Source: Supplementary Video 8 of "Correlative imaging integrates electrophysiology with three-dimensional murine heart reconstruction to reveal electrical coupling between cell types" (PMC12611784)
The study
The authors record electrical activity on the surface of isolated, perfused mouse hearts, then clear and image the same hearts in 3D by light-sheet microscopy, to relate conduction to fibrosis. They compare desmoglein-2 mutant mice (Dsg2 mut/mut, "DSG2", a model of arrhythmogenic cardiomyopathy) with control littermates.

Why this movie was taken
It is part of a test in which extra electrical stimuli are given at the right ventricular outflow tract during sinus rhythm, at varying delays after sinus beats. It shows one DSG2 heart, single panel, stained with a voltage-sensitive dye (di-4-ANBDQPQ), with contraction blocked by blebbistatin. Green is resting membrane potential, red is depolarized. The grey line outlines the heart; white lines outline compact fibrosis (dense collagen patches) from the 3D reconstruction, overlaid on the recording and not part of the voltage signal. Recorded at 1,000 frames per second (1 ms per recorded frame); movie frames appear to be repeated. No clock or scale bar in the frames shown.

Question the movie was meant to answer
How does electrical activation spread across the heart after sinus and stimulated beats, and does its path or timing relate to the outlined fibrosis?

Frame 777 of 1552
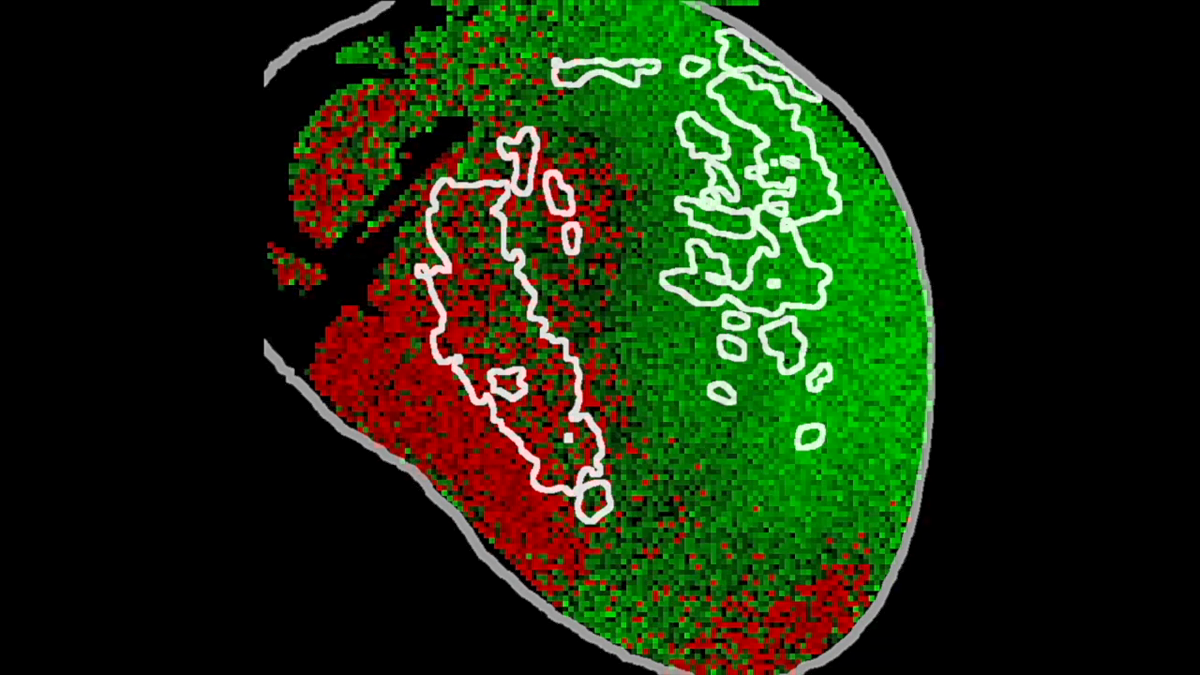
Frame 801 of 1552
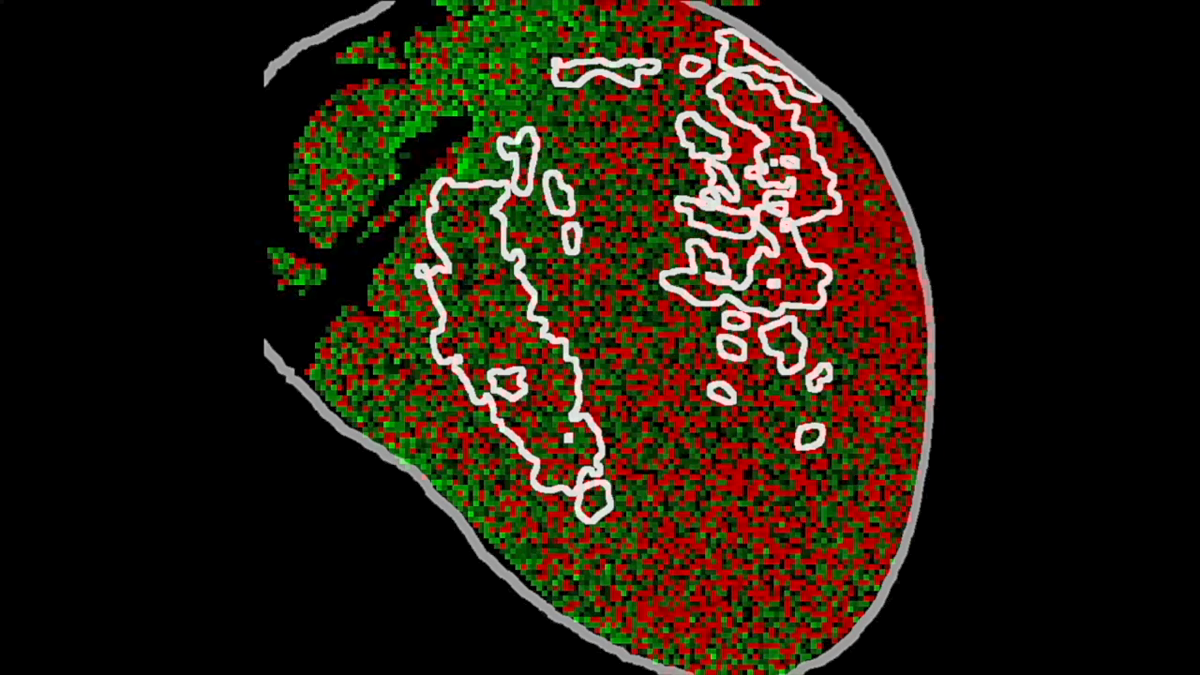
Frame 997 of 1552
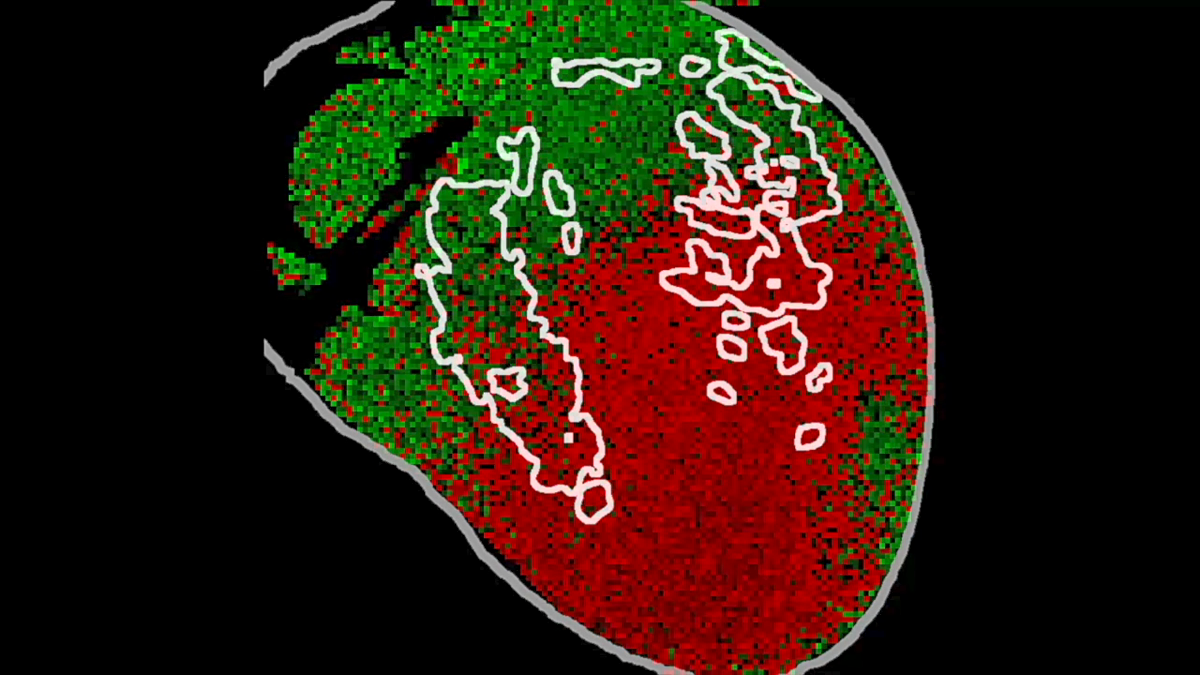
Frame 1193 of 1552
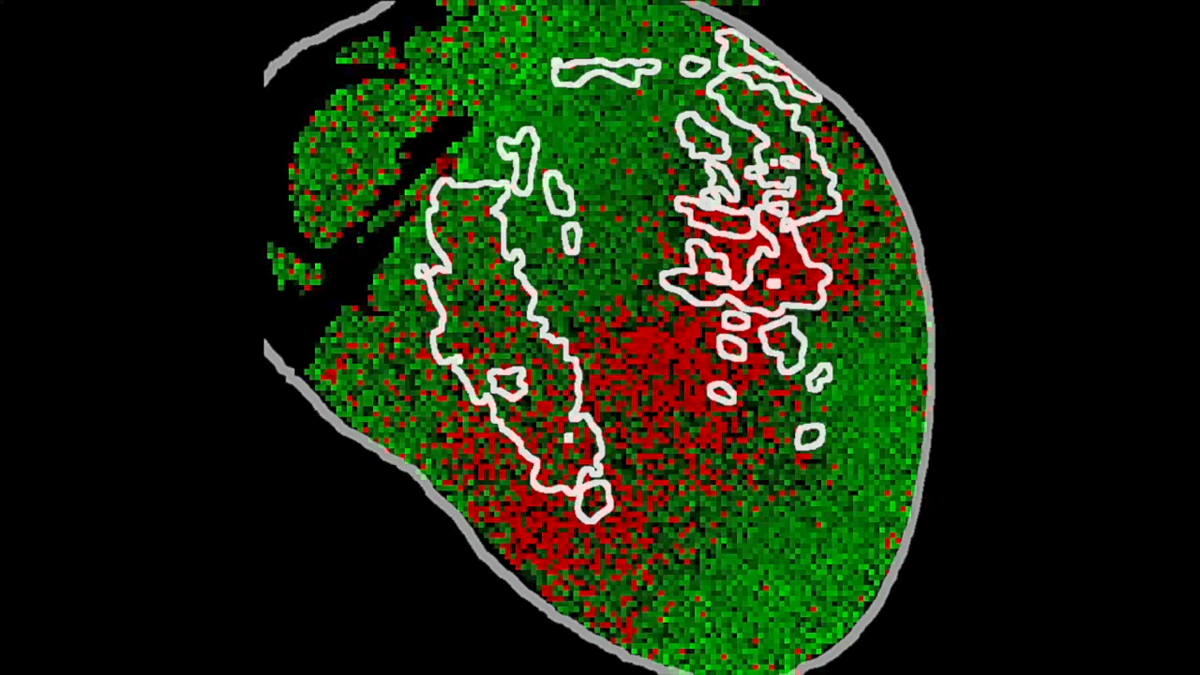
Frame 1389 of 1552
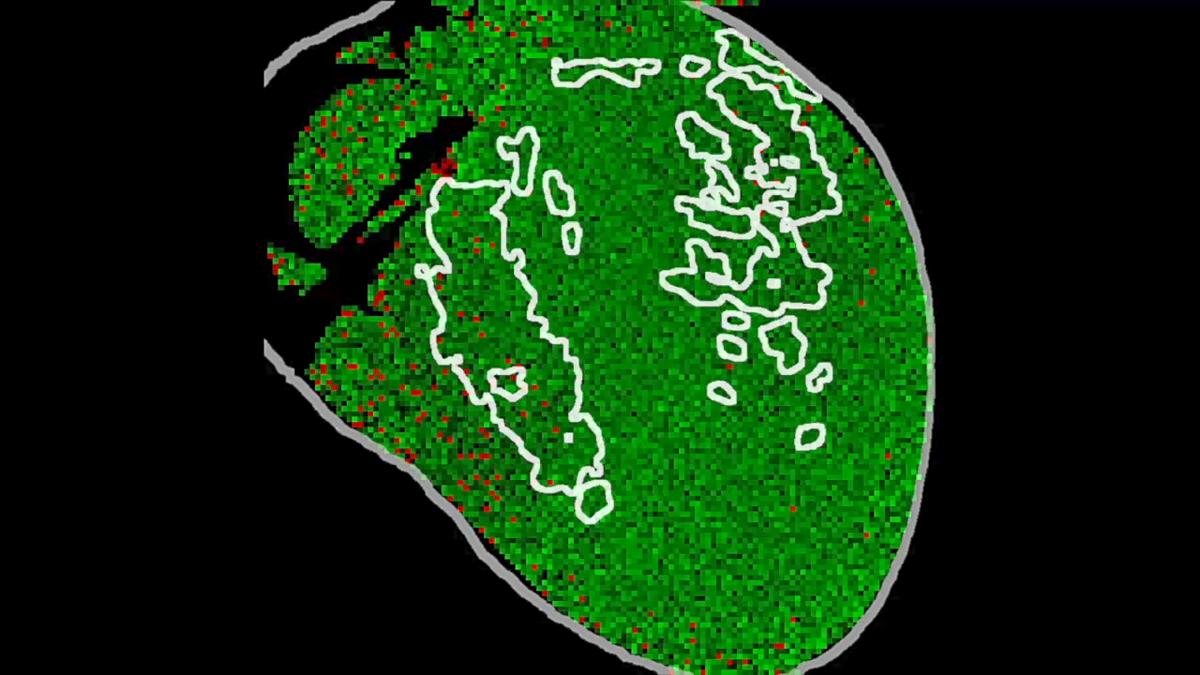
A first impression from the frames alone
During fast rhythm the inner border of the long scar coincides with a boundary between independently timed muscle on each side. Seen: at 997, 1106 and 1327 dense depolarization fills the centre and falls off along much of the long scar's inner outline, while lateral muscle is patchy or at rest. At 885, 974, 1062 and 1283 the reverse holds: flank and scar interior are depolarized while the centre is near rest. In beat 2 (289) no such boundary remains and both sides are fully depolarized. Inference: the scar border may become a rate-dependent line of block or slow transverse conduction, although depolarization still enters the outline. The flank fired earlier in each cycle, so refractoriness alone could place a boundary nearby. Its repeated alignment with the outline is what merits testing.

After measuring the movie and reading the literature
Fast heartbeat circles a scar it once crossed
In this one diseased mouse heart, slow beats pass the long scar almost without delay, but in each complete cycle of the induced fast rhythm the wave goes down one side, around the lower end and up the other side as a single loop, as the source paper already describes; that the scar itself sets the line is likely but only weakly supported by placement tests.

What went against the idea comes first. A placement test that needs no activation times does not tie the timing boundary to the scar at the usual threshold (p 0.12-0.28 over four cycles), nor to its inner border (0.16-0.47), and a second heart does not confirm the tie (p 0.42 and 0.07). An earlier test on activation times was more favourable to the scar (p 0.00-0.06) but not consistently to the inner border (up to 0.68). Scar depth and fibre angle could not be tested.

The boundary itself is plain. I rebuilt a voltage-like trace at each point with the outline masked and timed the upstroke. In 3 of 3 slow beats the wave passes the long scar with local steps of 0-3 frames. In 4 of 4 complete fast cycles, neighbouring points on a line through the scar differ by 42-57 frames, about 21-29 ms. The step lies mostly in the scar body, approaches the inner border only near the upper end, and began at the outer border in the initiating beat. It stayed within about 14 px SD across cycles, against a scar width of 94 px.

The two sides are not independently timed. In 5 of 5 passages the flank tip, the muscle below it and the centre fire in that order. The wave runs down the flank, turns under the scar, climbs the centre and re-enters at the base, with a partner wave on the right. A similar early order is visible in the second heart, coarsely sampled.

The best explanation is a figure-of-eight re-entrant loop in which crossing at the scar fails or becomes very slow at high rate. The loop is seen. That the scar sets the line is likely, helped by the paper's pacing maps, but refractoriness or circuit shape could contribute or even suffice. Complete block against slow crossing, and the cellular cause, are untested. All this concerns one scar in one heart.

The paper reports the event: conduction fails near compact fibrosis at short delays, and Fig. 5 draws the loop in this heart. The supplement adds nothing on it. Double-loop re-entry after early stimuli is known from dog infarcts.

What remains is the ending. Delay around the lower tip was 9, 24, 33, 27 and 48 frames, then the sixth passage reached the tip and died. The longest fifth delay and the failure held in 9 of 9 analysis variants; a steady weakening beforehand did not. It is one episode of a familiar kind.

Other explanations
1) Refractoriness or circuit geometry sets the line and the scar is only nearby (about 0.2). For: the early beat came 33 ms after sinus; wrap-free placement p 0.12-0.28; no confirmation in Video 9. Against: place held over 4 cycles (SD 14 px); paper's pacing maps. It may also act together with the scar.
2) Independent regions (under 0.03). Against: 5 of 5 passages one to one in fixed order.
3) Display, overlay or smoothing artefact (about 0.03). For: outline pixels hide data, nonlinear colours. Against: lines masked and the same measure gives 0-3 frame steps in 3 of 3 slow beats.
4) Fixed insulation (about 0.02). Against: slow beats cross.
5) Slow transverse conduction instead of complete block (about 0.3, compatible with the main explanation). Step shrinks from 54-69 frames at y=272 to 18-38 at y=488, as pivoting or slow crossing would both give.

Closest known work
PMC12611784 (source; passages read, Figs 4, 5, 7 viewed): same heart, block near compact fibrosis, same circuit. Left over: measured steps, line mostly in the scar body, and the ending. PMC4533242 (opened, passages read), the nearest outside paper: in dog infarct border zone early stimuli give a unidirectional block line and double-loop re-entry, the line overlapping the isthmus sides within 4.8 mm; differs in species, disease and proposed cause (thickness change). Not opened, abstracts only: PMC12681017 (human scar circuits), PMC2806968 (tachycardia initiation in infarcted human heart), PMC6199960 (activity within rat scar).

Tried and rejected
Independent timing: rejected. Inner border as the general site: rejected. Claim that placement tests firmly tie the line to the scar: withdrawn after the wrap-free test. Fixed 97-frame wrap: distorts c4, so unwrapped steps are primary. c5 activation map discarded, as the centre has no upstroke. Steady fall of upstroke before the ending: withdrawn, depends on region. Video 9: coarse sampling; placement not significant. Tests against scar depth and fibre angle: cannot be run from the movie.

